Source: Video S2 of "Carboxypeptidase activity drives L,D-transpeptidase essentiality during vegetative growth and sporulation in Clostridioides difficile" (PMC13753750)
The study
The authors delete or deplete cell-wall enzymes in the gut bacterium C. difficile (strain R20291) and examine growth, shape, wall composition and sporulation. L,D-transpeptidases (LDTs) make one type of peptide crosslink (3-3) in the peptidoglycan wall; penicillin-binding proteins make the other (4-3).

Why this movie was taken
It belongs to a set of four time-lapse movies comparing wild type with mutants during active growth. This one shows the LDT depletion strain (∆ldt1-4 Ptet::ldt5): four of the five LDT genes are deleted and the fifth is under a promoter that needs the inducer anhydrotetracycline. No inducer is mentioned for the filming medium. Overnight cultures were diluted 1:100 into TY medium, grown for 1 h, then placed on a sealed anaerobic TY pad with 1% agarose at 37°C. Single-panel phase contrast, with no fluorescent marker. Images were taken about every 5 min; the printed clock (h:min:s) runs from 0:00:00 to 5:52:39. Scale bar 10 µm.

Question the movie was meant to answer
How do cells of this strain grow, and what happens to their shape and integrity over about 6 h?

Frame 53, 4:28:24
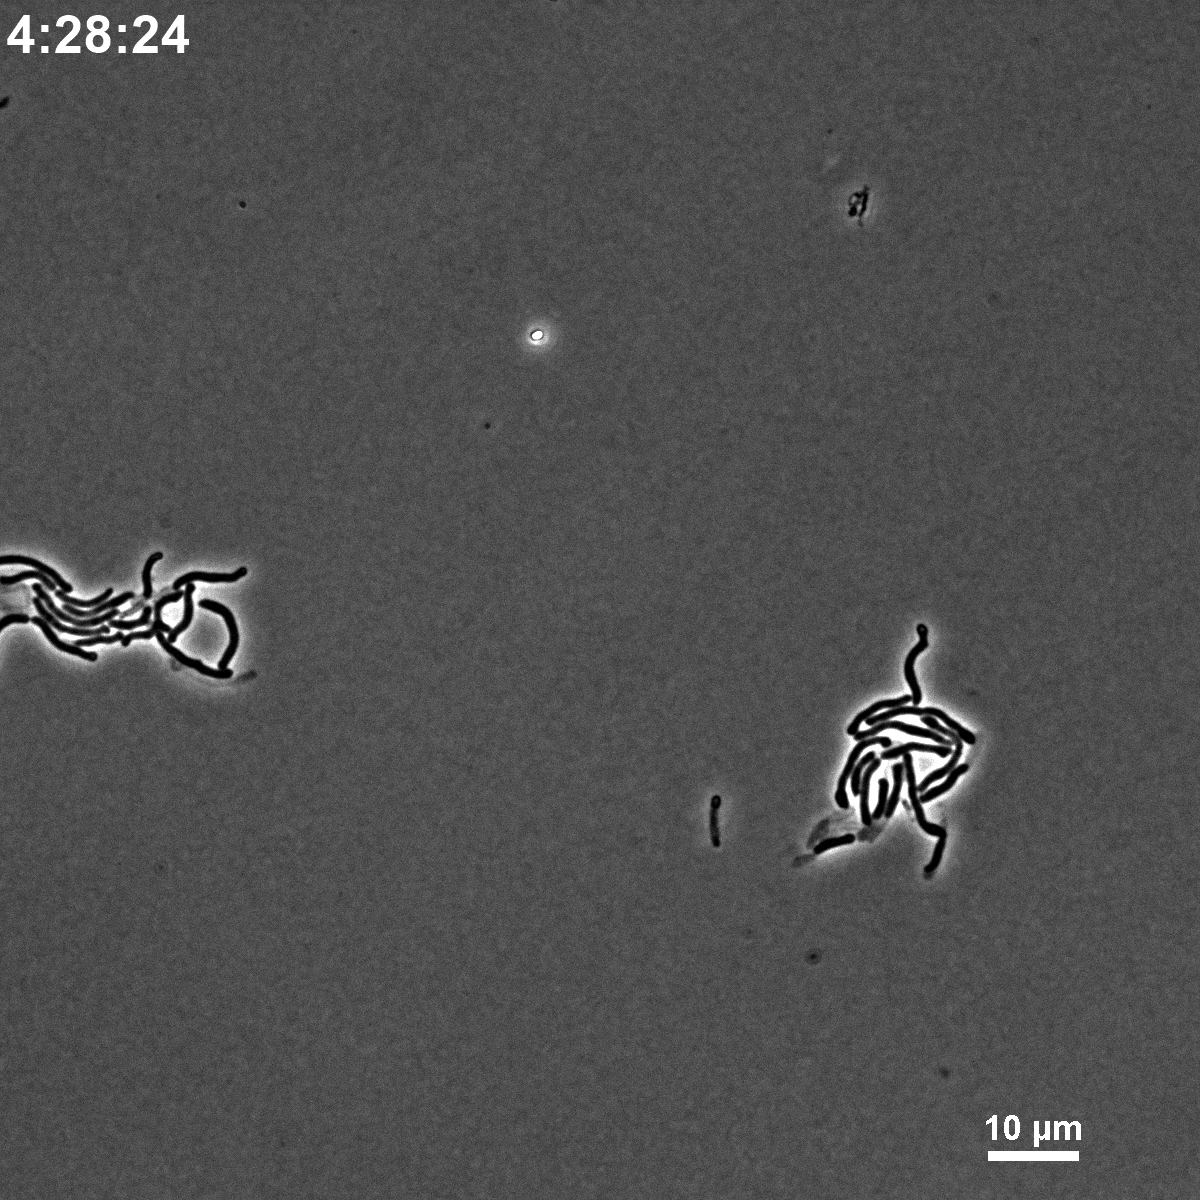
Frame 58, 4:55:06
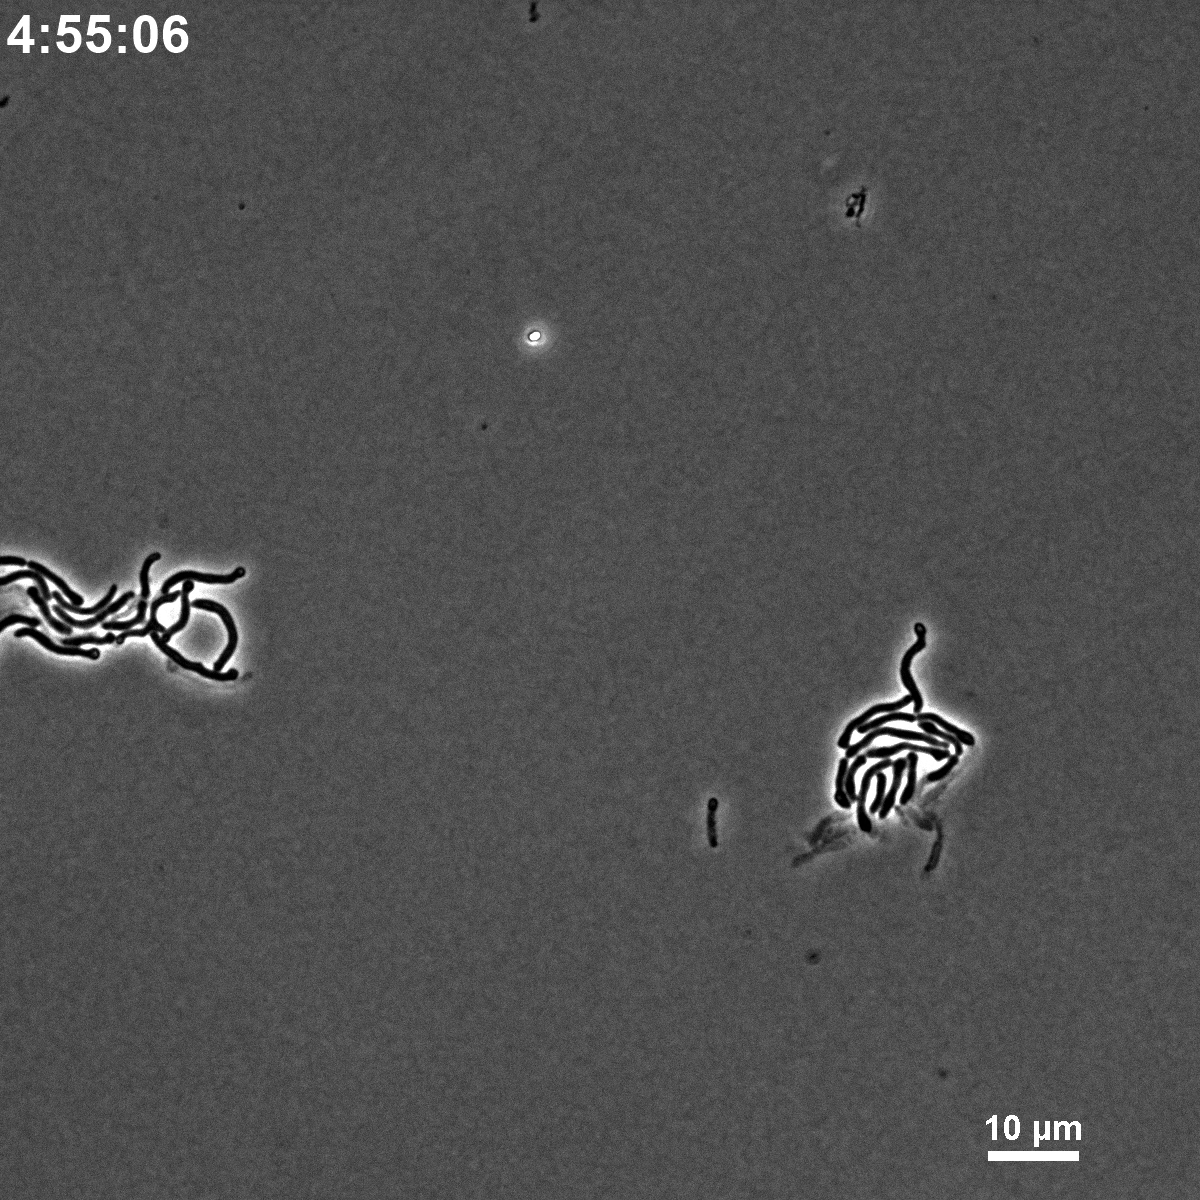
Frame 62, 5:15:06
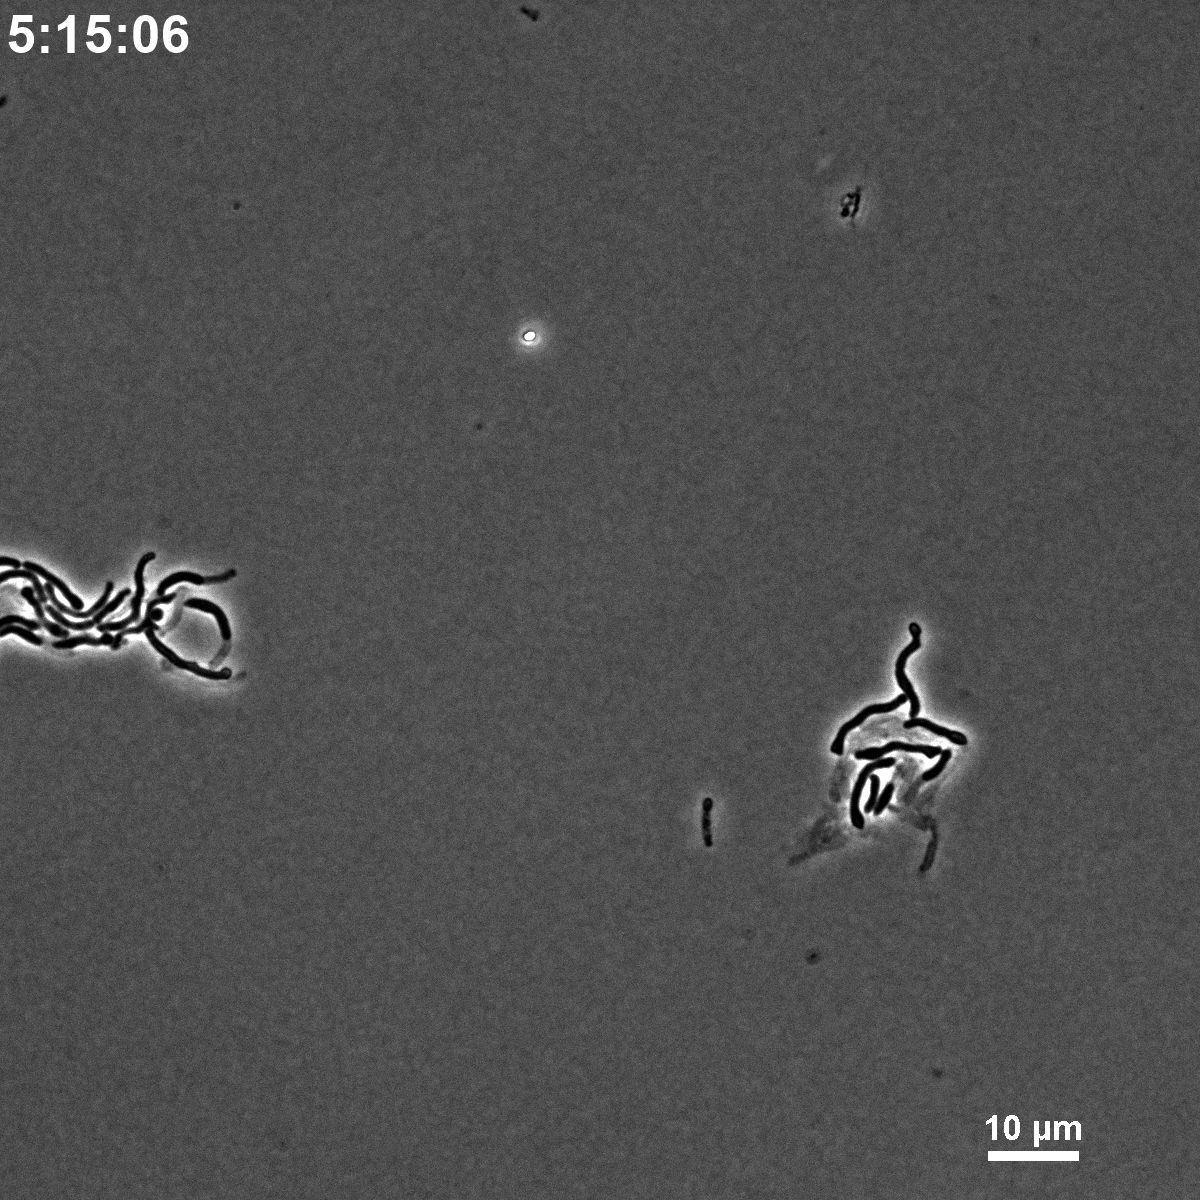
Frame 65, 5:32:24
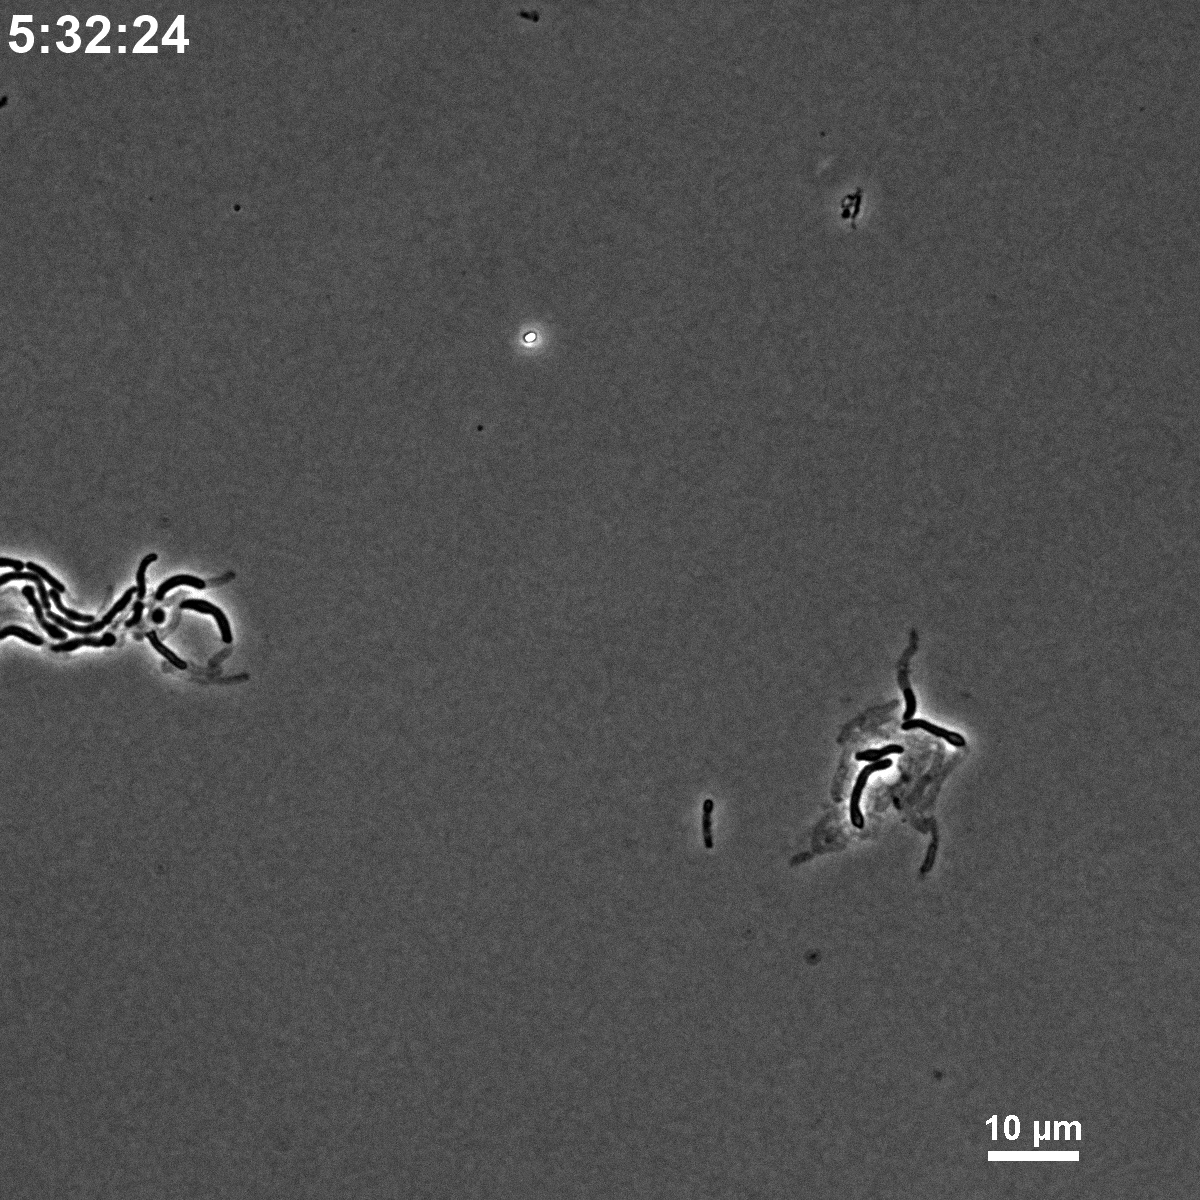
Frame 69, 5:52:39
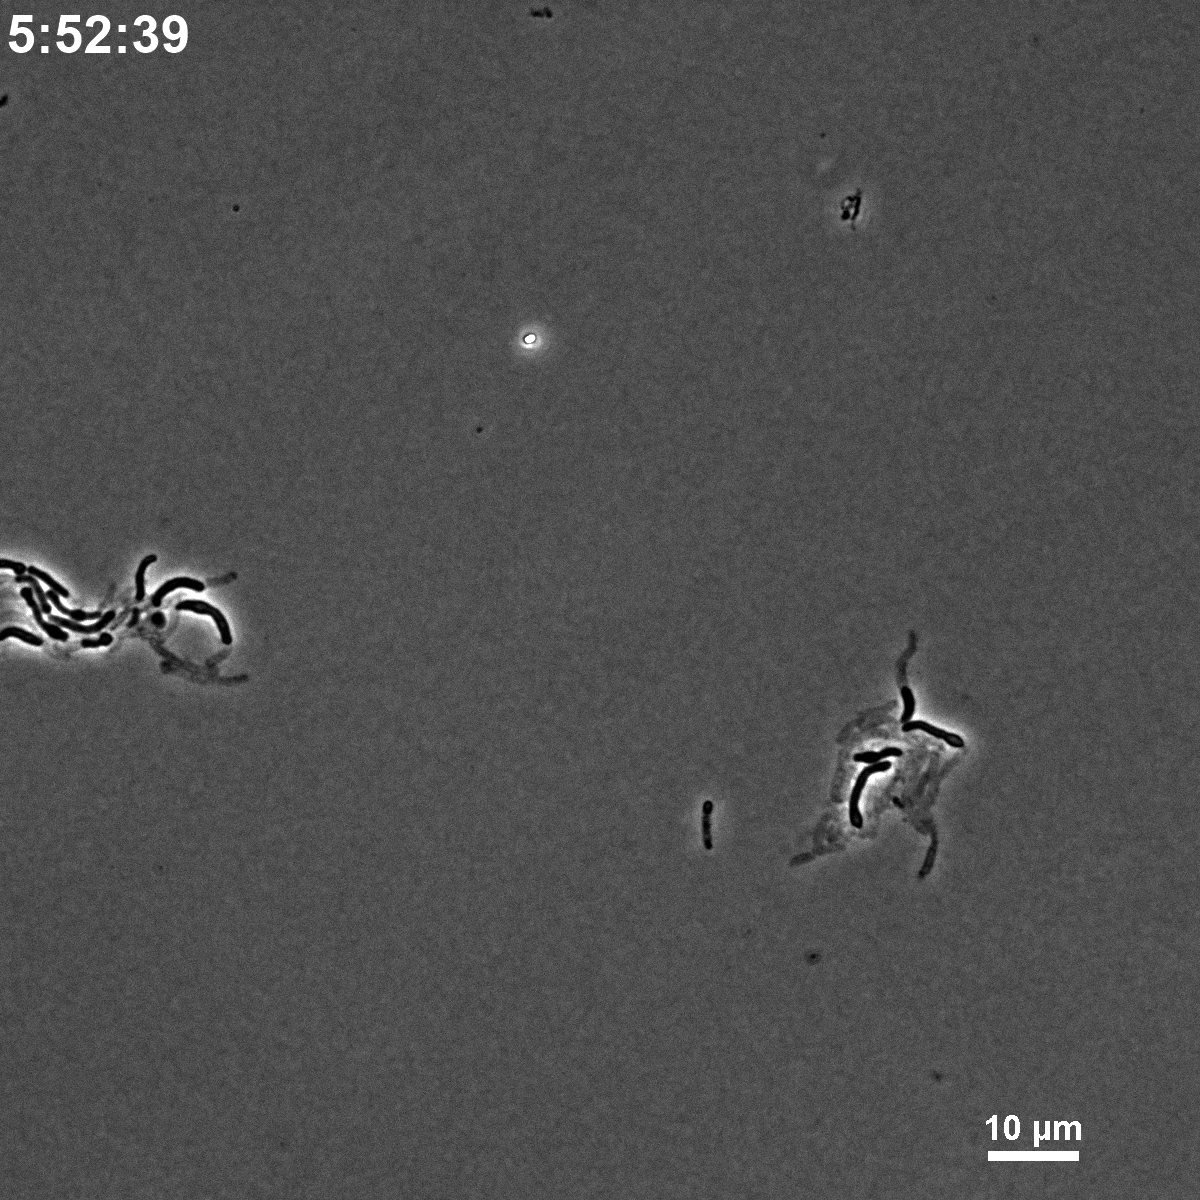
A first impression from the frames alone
A round, dark, enlarging body appears among lysing rods and outlives them. A pale blob at 5:00 becomes a round, phase-dark body of about 1.2 µm by 5:05 and about 1.5-1.8 µm by 5:52, while the neighbouring rods empty. It has no rod shape and keeps its contents. Inference: it could be a protoplast or wall-deficient body squeezed through a failing pole, possibly an L-form-like escape, or a severely swollen minicell-like compartment. The lasting dark contents make debris less likely. Surviving without osmoprotectant would be surprising for a naked protoplast, so it may keep a partial wall. A rod or bulge seen end-on remains possible.

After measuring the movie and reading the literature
Round body outlasts the lysing rods touching it
In one film of C. difficile lacking most of its L,D-transpeptidase wall enzymes, one round, dark body appeared beside a rod tip within a five-minute interval and stayed dark for about 50 minutes, to the end of the film, while at least two rods beside it emptied; what it is made of, how it formed and whether it is alive are untested.

What cannot be settled comes first. Calling this body a protoplast or L-form needs membrane, wall and DNA stains, a focal stack and longer filming with inducer; none can be had from a single-plane phase film. There is one body, in one film, and no second film of this strain.

The observation itself holds. Its position is bright up to 4:55; at 5:00 a grey blob about 0.9 um wide lies against a rod tip with a paler bridge; one frame later a black disc stands apart. The surroundings are nearly saturated white, so a faint object could have been hidden earlier.

It stays round and black for ten frames, to the end. Width by a strict threshold is 1.07-1.19 um in frames 60-64, then 1.46 um in frame 65 and 1.63 um in frame 69, the last inflated by debris (area-based 1.52 um). The step coincides with lysis of touching rods and loss of halo. Other rods widened about 8-22% without that step, but they lie away from the lysed cells, so halo remains a possible main cause. Growth is not shown.

At least two adjacent rods empty while the body stays dark; on a profile through one, intensity rises from 18 to 137 while the body's core is unchanged. It is therefore probably a compartment separate from those rods. Two attached polar bulbs measured elsewhere burst with their cells (2 of 2), one with a non-monotonic signal, but another bulb in the left cluster stays dark to the end, and several rods also persist. Persistence alone is thus not special. The absence of a pale centre argues against an upright rod, but black clipping weakens that. Small dark specks also remain among debris in the right cluster.

A polar bleb that sealed off is the best reading, at about 50%; a walled swollen pole (25%) and a focus or tilt change (15%) remain open. That loss of crosslinks caused it is plausible for this strain but untested for this body.

The other three movies gave no detection, by a detector that also misses this body whenever it touches a rod. The source text reports bulges and lysis, not a detached body; the supplement text and Figs S1-S2 add nothing, and Fig 3 could not be opened. The nearest opened work is Listeria, where polar blebs fill and pinch off as wall-deficient cells but lyse quickly in hypotonic medium. What is left as new is one unproven example with a different genetic background. The 2024 paper on this strain was not found.

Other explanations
(1) Walled swollen pole or minicell-like compartment, closed by a septum: about 25%. For: polar bulbs occur in this film; a partial wall would explain persistence; a bulb at the left (near x 107, y 637) is dark from about frame 60 to 69. Against: no swollen pole was seen at that spot before frame 59. Two other bulbs, chosen by eye, burst with their cell (2 of 2 measured): bulb 1 centre 0.6, 7.8, 65 over f37-39; bulb 2 1.8, 4.9, 3.9, 17.7, 172 over f45-49 (not monotonic; 35.7 at f50, when the position is no longer followed). With the persistent left bulb, bulb lysis is not a rule.
(2) Rod end or short cell tilting or moving into focus: about 15%. For: grey then black at f59-60; white saturation could hide it before. Against: no pale centre in 10 frames, unlike several tilted-looking tips, although clipping weakens this; no rod is seen attached after its neighbours empty.
(3) Condensed residue: about 5%. Against: lysis remnants are mostly grey; the touching rods were intact when it appeared. Small dark specks do remain among debris in the right cluster, which is evidence for this rival.
(4) Spore or image artefact: under 2%; phase-dark, background and drift stable.
(5) Halo change alone for the enlargement: explains an unknown share; not excluded as the main cause of the f64-65 step.

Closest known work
Nearest opened: PMC9981463 (passages). In Listeria, endolysin lesions, preferentially polar, give blebs that fill and pinch off as wall-deficient cells. Same: round body from a weakened wall, possibly at a pole. Differs: enzyme attack, cryo-electron tomography, proven viability, osmoprotection; in hypotonic medium such bodies lyse rapidly. PMC5589764 (passages): B. subtilis membrane extrudes through endolysin holes, rounds up and detaches from dying cells; differs in being membrane vesicles. PMC13753750 (source, passages): bulges and lysis. PMC13492132 (passages) and PMC12539705 (passages): C. difficile envelope papers, nothing matching in the passages read. PMC10272550 (opening only): L-form transition. The 2024 PNAS paper on this depletion strain was not found in three searches and may show similar bodies. Left as new: one such body in an L,D-transpeptidase depletion strain of C. difficile on TY agarose with no osmoprotectant mentioned.

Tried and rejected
Circle fits gave threshold-dependent and debris-inflated diameters (up to 2-3 um late) and one non-fit at frame 59; short chords and isolated area used instead. Isolated-rod width was spoiled by skeleton fragments. One upper-arc width before frame 62 crossed another cell. Rejected: steady growth (slow change plus a step); 'outlives the rods' (several rods also persist); my earlier contrast that attached bulbs lyse while this body persists (2 of 2 measured lyse, but at least one unmeasured bulb stays dark). Not done: a systematic count of all bulbs and of all lysed rods.

